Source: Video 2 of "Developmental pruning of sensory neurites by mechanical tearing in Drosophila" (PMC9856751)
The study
Class IV dendritic arborization (c4da) neurons are sensory neurons of the Drosophila body wall. At metamorphosis, the hormone ecdysone triggers them to lose their larval dendrites without loss of the neuron itself. The authors use live imaging, brief sonication and genetics in early pupae to ask how dendrites become separated from the cell body.

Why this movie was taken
It is one of the close-up recordings of dendrites near the cell body, made in living pupae between 5 and 12 h after puparium formation (APF). One c4da neuron expresses the membrane marker CD8::GFP under ppk-GAL4; no mutation or treatment is mentioned. Single panel, inverted grey scale, so GFP signal appears dark on white. The surrounding tissue has no marker of its own. Inverted confocal microscope, one frame per minute for 10 min, at 10 h APF (11 frames). No clock or scale bar is printed.

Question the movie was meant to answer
What happens to the neuron's dendrites and to the position of the visible structures over these ten minutes?

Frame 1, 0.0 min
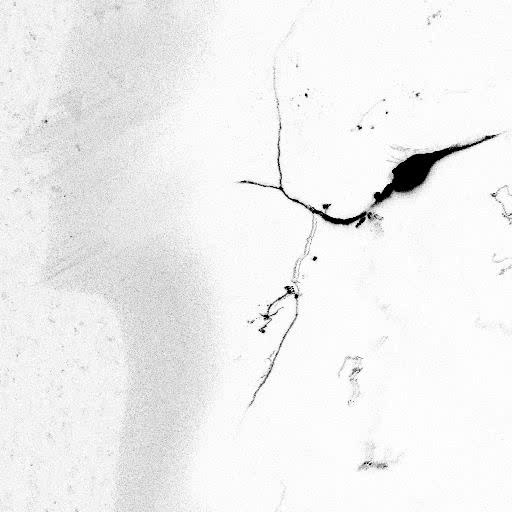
This is a c4da sensory neuron partway through pruning. In the larva its branched dendrites spread beneath the epidermis and detect noxious stimuli, while its axon runs to the central nervous system. From other work, ecdysone at metamorphosis triggers local loss of microtubules and thinning of proximal dendrites. These then break from the soma, and epidermal cells engulf the fragments, while the soma and axon survive to grow an adult arbor.

CD8::GFP labels the neuron's membranes, so it shows shape and continuity but not the cytoskeleton or the unlabelled epidermis. At 10 h APF the arbor is already sparse. The soma carries a short, swollen dendrite stump, joined to a thick curved dendrite only by a faint, narrow neck, probably a thinned site close to severing; a thread below detection or out of focus could still connect them. Further out, this dendrite still bears long branches, one reduced to a pale, double-edged stretch with beaded clumps beyond it. Isolated puncta and fragments nearby are probably remnants of lost branches. The tapered process on the soma's opposite side may be the axon, but shape alone cannot settle that.

The test is whether the neck breaks, and whether soma and dendrite shift relative to each other, as expected if pulling by moving tissue helps separate them.

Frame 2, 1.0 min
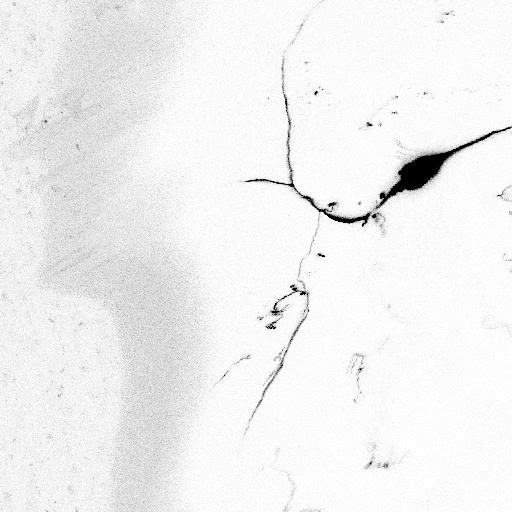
The neuron and the debris around it are being carried together toward the side where the soma's tapered process leaves, probably because the pupal tissue is moving. Soma, attached dendrite and isolated fragments all shift that way, and detached fragments cannot be pulled along by the neuron. Specks beside the animal, probably on a fixed outer layer such as the pupal case, stay exactly in place, so the stage has not shifted and the living tissue itself is moving beneath them. The shift is uneven: the outer branch point moves further than the soma and the curved dendrite, suggesting some tissue deformation. In other pupae, muscle twitches resume about 3 h before ecdysis movements (PMC8331185), a likely but unlabelled cause here.

The neck has not clearly broken. The stump now tapers into a thin strand reaching almost to the thick dendrite, with a small bulb beside it; stretching or a changed view could both produce this.

The pale, double-edged branch now appears as one very thin, continuous thread, so the earlier doubling was probably motion during image capture. This branch is severely thinned but still connected. Longer visible stretches of outer branches and of the tapered process are more likely tissue coming into focus than one-minute growth.

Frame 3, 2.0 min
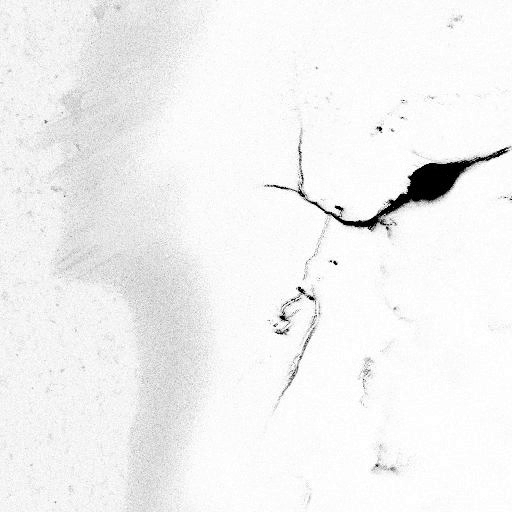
The dendrite is still attached to the soma: CD8::GFP now runs without a gap from the stump into the thick curved dendrite, through a broader bridge than a minute ago. The neuron is unlikely to have rebuilt this link within a minute. More likely, tissue tilting or shifting in depth brought an existing connection into view, so the earlier faint neck is weaker evidence of imminent severing than I suggested. The soma's fuller outline and the fading upper branch also fit a change in focal depth.

The tissue keeps carrying the neuron in broadly the same direction, and isolated fragments travel with it. The soma and dendrite move by similar amounts and do not separate measurably, whereas the farthest debris clump below them moves less, so the deformation remains uneven. The thin branch and its outer continuation look doubled again, consistent with movement during capture; its apparent gap before the beaded clumps is therefore not secure evidence of a break.

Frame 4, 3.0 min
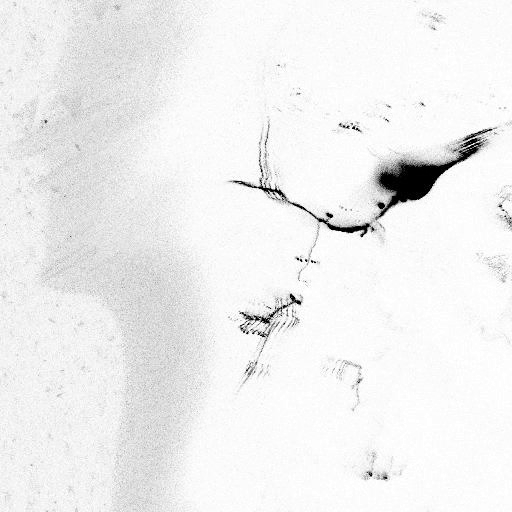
The tissue motion has reversed. The neuron and its neighbours now swing back, away from the side where the tapered process leaves, and detached fragments travel with them, so the neuron is not moving under its own power. Probably the pupal body wall is moving back and forth, perhaps through muscle contraction or a whole-animal shift, and not flowing steadily one way. Single puncta are repeated in rows, as expected if the tissue moved while successive depths were captured. Apparent differences in displacement between soma, branches and debris are therefore weaker evidence of deformation than I implied.

The dendrite's link to the soma again looks thin: the stump tapers to a fine strand that fades just short of the thick dendrite, with a round bulb beside it. The broad bridge at 2 min was thus probably thickened by motion, and a narrow neck remains plausible. Neither a break nor sustained separation of soma and dendrite is established. The thin outer branch also still leaves the dendrite.

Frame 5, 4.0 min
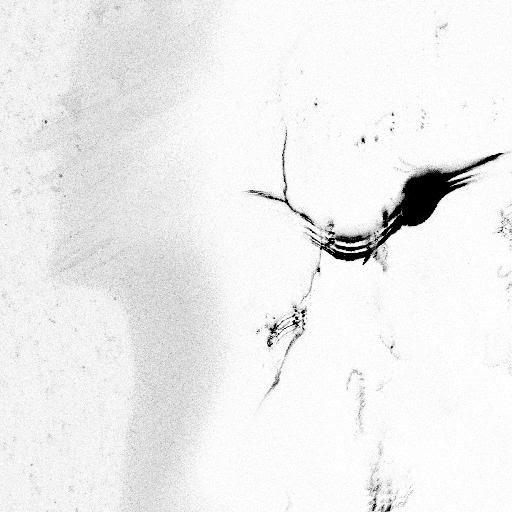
The body wall has changed direction again, carrying the neuron back toward the tapered process and, more strongly, sideways toward the thin beaded branch. Nearby isolated fragments make broadly the same move, so this is passive transport, probably caused by muscle contraction or tissue shifting in the pupa. The specks beside the animal have still not moved, which rules out a stage shift.

The tissue was also moving during capture: the curved dendrite and tapered process appear as parallel copies, and the bulb beside the stump is drawn out across them. The copies are spread almost as far as the soma has moved since the last minute, so the tissue travels this distance within a single capture, and one view per minute cannot count the swings. These copies are not new branches, and the soma's rounder outline probably reflects motion or depth, not remodelling.

The copies show the neck clearly: several slender strands run from the soma into the bend without a gap. They are probably one process captured repeatedly, so the main dendrite is still attached by membrane, and soma and dendrite keep roughly their arrangement. The thin branch is also still whole: it can be followed from the dendrite to the edge of the beaded clumps.

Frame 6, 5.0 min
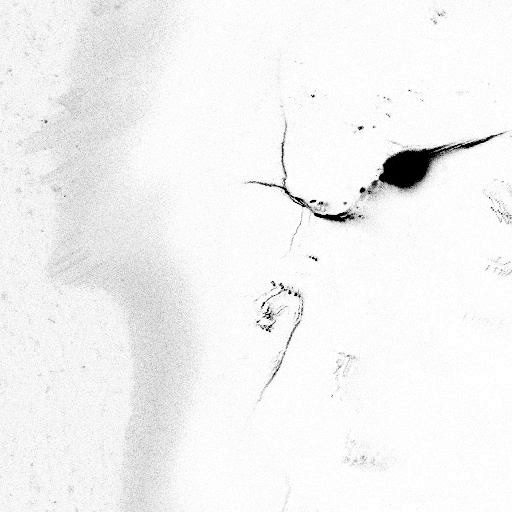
The body wall has swung back again, carrying the soma and dendrite away from the tapered process and the thin beaded branch. Detached fragments go the same way, so the transport is still passive. The soma and debris beyond it travel farther than the outer branch point and the puncta near it, consistent with tissue bending or compressing, though structures captured at different moments of a swing would also appear to move unequally.

The junction between soma and dendrite is now blurred. The stump is short, faint beads and a bulb lie beyond it, and the thick dendrite fades into haze at its soma-facing end; CD8::GFP between them is at its weakest so far, though not quite absent. Membrane ran continuously here a minute ago, so this could be a new break, but the hazy dendrite end and soft soma outline make it more likely that the tissue tilted part of the neck out of focus. Soma and dendrite have not moved apart, so severing remains unproven.

The thin branch reached the clumps a minute ago but now fades out about two-thirds of the way there. Such a gradual fade fits lost focus as well as a break.

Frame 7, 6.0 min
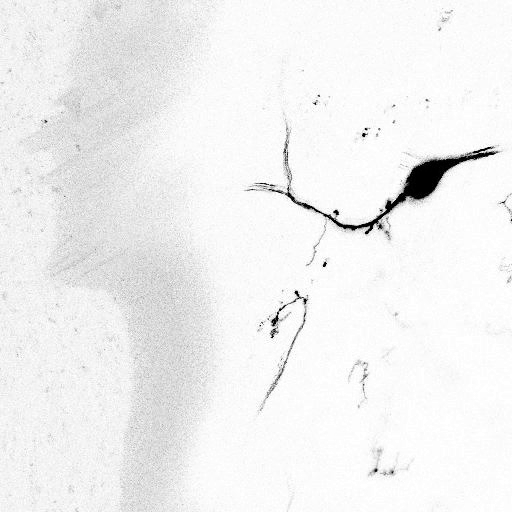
The proximal dendrite is still intact. CD8::GFP runs unbroken from the soma through the curved dendrite to the outer branch point, and the junction is fairly thick, with no obvious constriction. Because the neuron is unlikely to rejoin a broken dendrite within a minute, the gap at 5 min was most likely lost focus, not severing. The junction's apparent width changes too much with the tissue's tilt and motion to judge thinning from one view. The former bulb now looks like a knob on the dendrite's flank, with short side twigs nearby that are probably remnants of pruned branches.

The body wall has swung back toward the tapered process, carrying detached fragments with it. The soma travels farther than the outer branch point, and debris on the soma's side also moves farther than debris near that point. The tissue, and the dendrite with it, may therefore be briefly stretched, although tilt or capture timing could contribute.

The thin branch has probably lost its link to the beaded clumps. It reached them at 4 min, but now ends sharply about three-fifths of the way, just past a kink. The remaining stub and the clumps are both crisp, which argues against lost focus, although a steeply tilted middle stretch could still be missed. The clumps have not moved away from the branch's base, so nothing shows that it was pulled apart.

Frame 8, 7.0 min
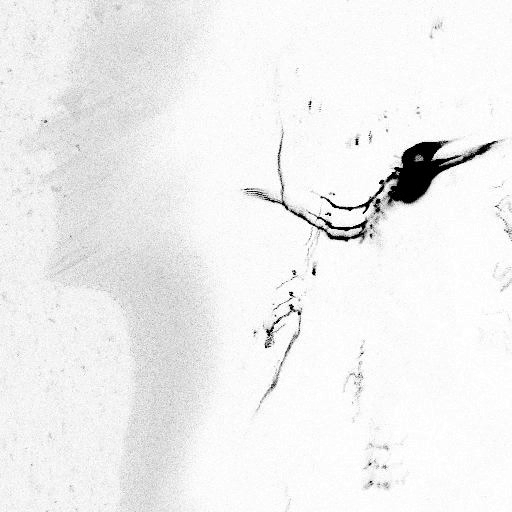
The body wall lurched while the neuron's successive depths were being captured, mostly crosswise to the soma–dendrite axis. The soma therefore appears twice and the curved dendrite three times, but the neuron has not divided or branched: the detached debris below is repeated along the same direction. Compared with a minute ago, the lowest copies, the outer branch point and the isolated puncta all lie farther from the tapered process and toward the beaded branch, so transport is still passive, probably muscle-driven.

The spread copies help with the neck. One runs to the soma as a slender, knobbed strand with at most tiny gaps, while the others fade before reaching it, probably because the dendrite slopes through depth. This favours a surviving link, but a thinner one than the thick junction I described at 6 min, which may have been several depths superimposed. The pale spot in one soma copy may be its unlabelled nucleus.

The thin branch now ends close to a displaced copy of the clumps, so its break remains undecided.

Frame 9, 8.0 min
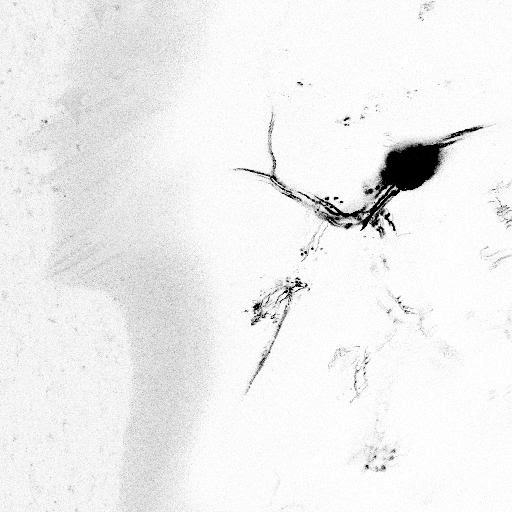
The soma and dendrite are still joined by membrane. Several parallel strands of CD8::GFP run from the soma to the bend of the dendrite without an obvious gap. Nearby puncta are repeated in the same sideways pattern, so these strands are most likely one slender process captured repeatedly as the tissue moved. This strengthens the case for a surviving connection and weakens the 5 min gap further. The copies' combined width says nothing about thickening, and membrane continuity does not show whether microtubules remain inside.

The body wall has swung back, carrying the outer branch point and the isolated puncta beside it by similar amounts, away from the beaded clumps. The lower debris moves less, consistent with uneven tissue motion, though smearing limits the comparison. Soma and dendrite show no sustained separation.

Short side twigs and faint fragments beyond them are now clearer, probably brought into focus by tilt and not newly shed. The thin branch still fades before the clumps, leaving its break undecided.

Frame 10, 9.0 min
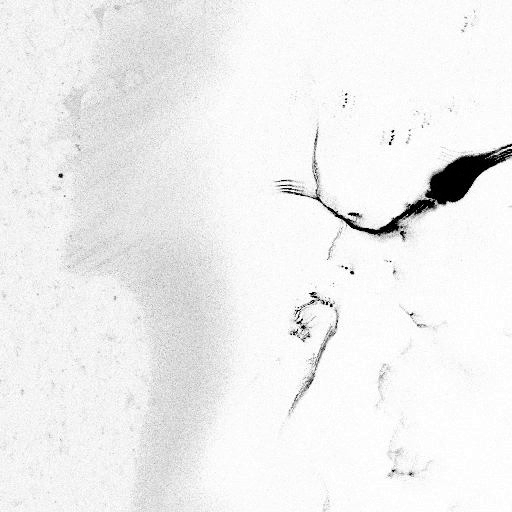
The body wall has swung back toward the tapered process in the largest displacement so far, nearly a soma length, again carrying the neuron passively: soma, outer branch point and isolated puncta move by similar amounts. The lower debris moves less. The edge of the hazy unlabelled area off to the side also shifts noticeably for the first time, by about half as much as the neuron, while the specks there stay exactly where they were. A stage shift therefore cannot explain the motion, which fits muscle-driven movement and deformation of the pupa beneath a fixed outer layer, probably the pupal case.

The dendrite runs as one strand from the outer branch point through its bend, then broadens into a stump beside the soma, where a narrow pale cleft cuts into the CD8::GFP. The cleft is incomplete: a small bridge of membrane still crosses it. It also lies at the soma's edge, not at the thin neck farther out. Puncta, the outer branch and the tapered process are repeated crosswise, so a jump between depths could produce it. The distance from soma to branch point is nearly unchanged, so no pulling apart is evident.

The hooked remnant, where the beaded clumps join their long tapered neighbour, keeps its shape. The thin branch stops about halfway to it with no signal beyond, although stub and hook are both visible, making a real break there more plausible.

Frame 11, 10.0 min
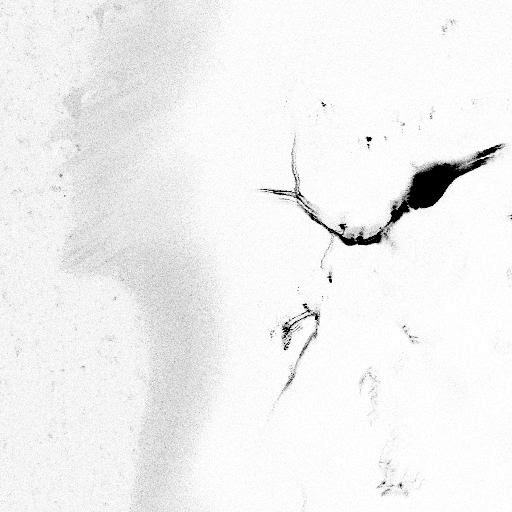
The body wall has swung back away from the tapered process, carrying the soma, outer branch point and isolated puncta by nearly equal amounts. The lower remnants move less in that direction but farther crosswise, and the hazy tissue hardly moves, so the deformation is again uneven.

The dendrite is probably still attached. The incomplete cleft of 9 min has nearly closed, leaving at most a hairline, so it was more likely motion or depth than a break. A knobbed stump narrows to a fine strand that reaches the thick curved segment, much as at 0, 1 and 3 min, which supports a persistently thin neck. The bend sits lower while soma and branch point stay equally far apart, perhaps through slack or crosswise capture distortion.

The thin branch again stops about halfway to the hooked remnant. The compact bead near its tip has lain beside the branch since the start and is not a newly shed piece. The branch's outer half has been missing in the sharpest views since 6 min, while its base and the remnant stay as far apart as before, so it was probably severed or lost that stretch between 4 and 6 min, without visible recoil of the remnant.

Over ten minutes, then, the body wall repeatedly carries the neuron back and forth. The main dendrite is not shown to sever; the thin outer branch probably does. Such movements could strain weakened sites, but this recording does not show that they cause the break.

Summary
In this ppk-GAL4 class IV sensory neuron, ecdysone-triggered pruning has already left a sparse arbor. From other work, proximal microtubules are lost, dendrites thin and are severed between 6 and 12 h APF, and epidermal cells engulf the fragments (PMC7202059) while the soma and axon survive. CD8::GFP reports only the neuron's membranes.

At 0 min a swollen stump leads through a thin neck into a thicker curved dendrite. Over ten minutes the body wall repeatedly carried neuron and detached fragments together: toward the tapered process at 1–2 min, back at 3 min, then to and fro until 10 min, with the largest shift at 9 min. Nearby specks stayed fixed throughout, so this was not stage drift. The motion was passive for the neuron and probably muscle-driven: other pupae begin muscle twitches about 3 h before ecdysis movements (PMC8331185). Displacement was uneven. Movement during depth capture produced parallel copies (3, 4, 7 and 8 min), so the tissue moves within seconds and minute-by-minute views undercount the swings.

The neck was faint at 0, 1, 3 and 10 min and blurred at 5 min, but membrane was continuous at 2, 4, 6 and 8 min, and the 9 min cleft was bridged. Proximal severing is not established. A thin outer branch reached its beaded clumps, or nearly so, through 4 min, but ended well short at 6, 9 and 10 min.

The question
The movie answers the question partly. For position, the answer is clear: neuron and isolated fragments move back and forth together past fixed specks, ending displaced from the start toward the tapered process (compare 0, 3, 5, 9 and 10 min). The soma–branch-point distance fluctuates by only about 5% without steady widening.

For dendrite fate, the main dendrite probably remains attached by a thin neck (0 and 10 min; strands at 4 and 8 min), and the 5 min gap was probably lost focus. The thin outer branch was probably severed between 4 and 6 min, with moderate confidence. The movie fits tissue movement straining weakened dendrites, but does not test whether force causes severing.

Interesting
1. The thin outer branch's visible length falls to about half the distance to the clumps by 9–10 min, yet the clumps stay about as far from its base. It may have broken and lost or withdrawn its outer stretch, or that stretch may have tilted out of focus, though stub and clumps both stay visible. Confidence is moderate. Faster volumetric imaging with brighter membrane and microtubule markers would decide.

2. The specks never move, and the edge of the hazy area shifts only slightly through 8 min, then clearly at 9–10 min, while the neuron swings throughout. The specks probably lie on the pupal case, with the living body wall moving beneath it; the haze may be autofluorescent cuticle. Movement against the case need not strain dendrites; unequal movement of neuron and epidermis would. I am confident of the unequal motion, not its cause. Labelling epidermis, cuticle and muscle, then silencing muscle, would test it.

3. A swollen stump with a knob and short twigs flanks the thin neck at 0 and 10 min. Round varicosities in thinned proximal dendrites are known in pruning c4da neurons (PMC7202059), so the knob may be one, or it and the twigs may be remnants of pruned branches. Confidence is low. Endosome and actin markers, followed until severing, would distinguish them.

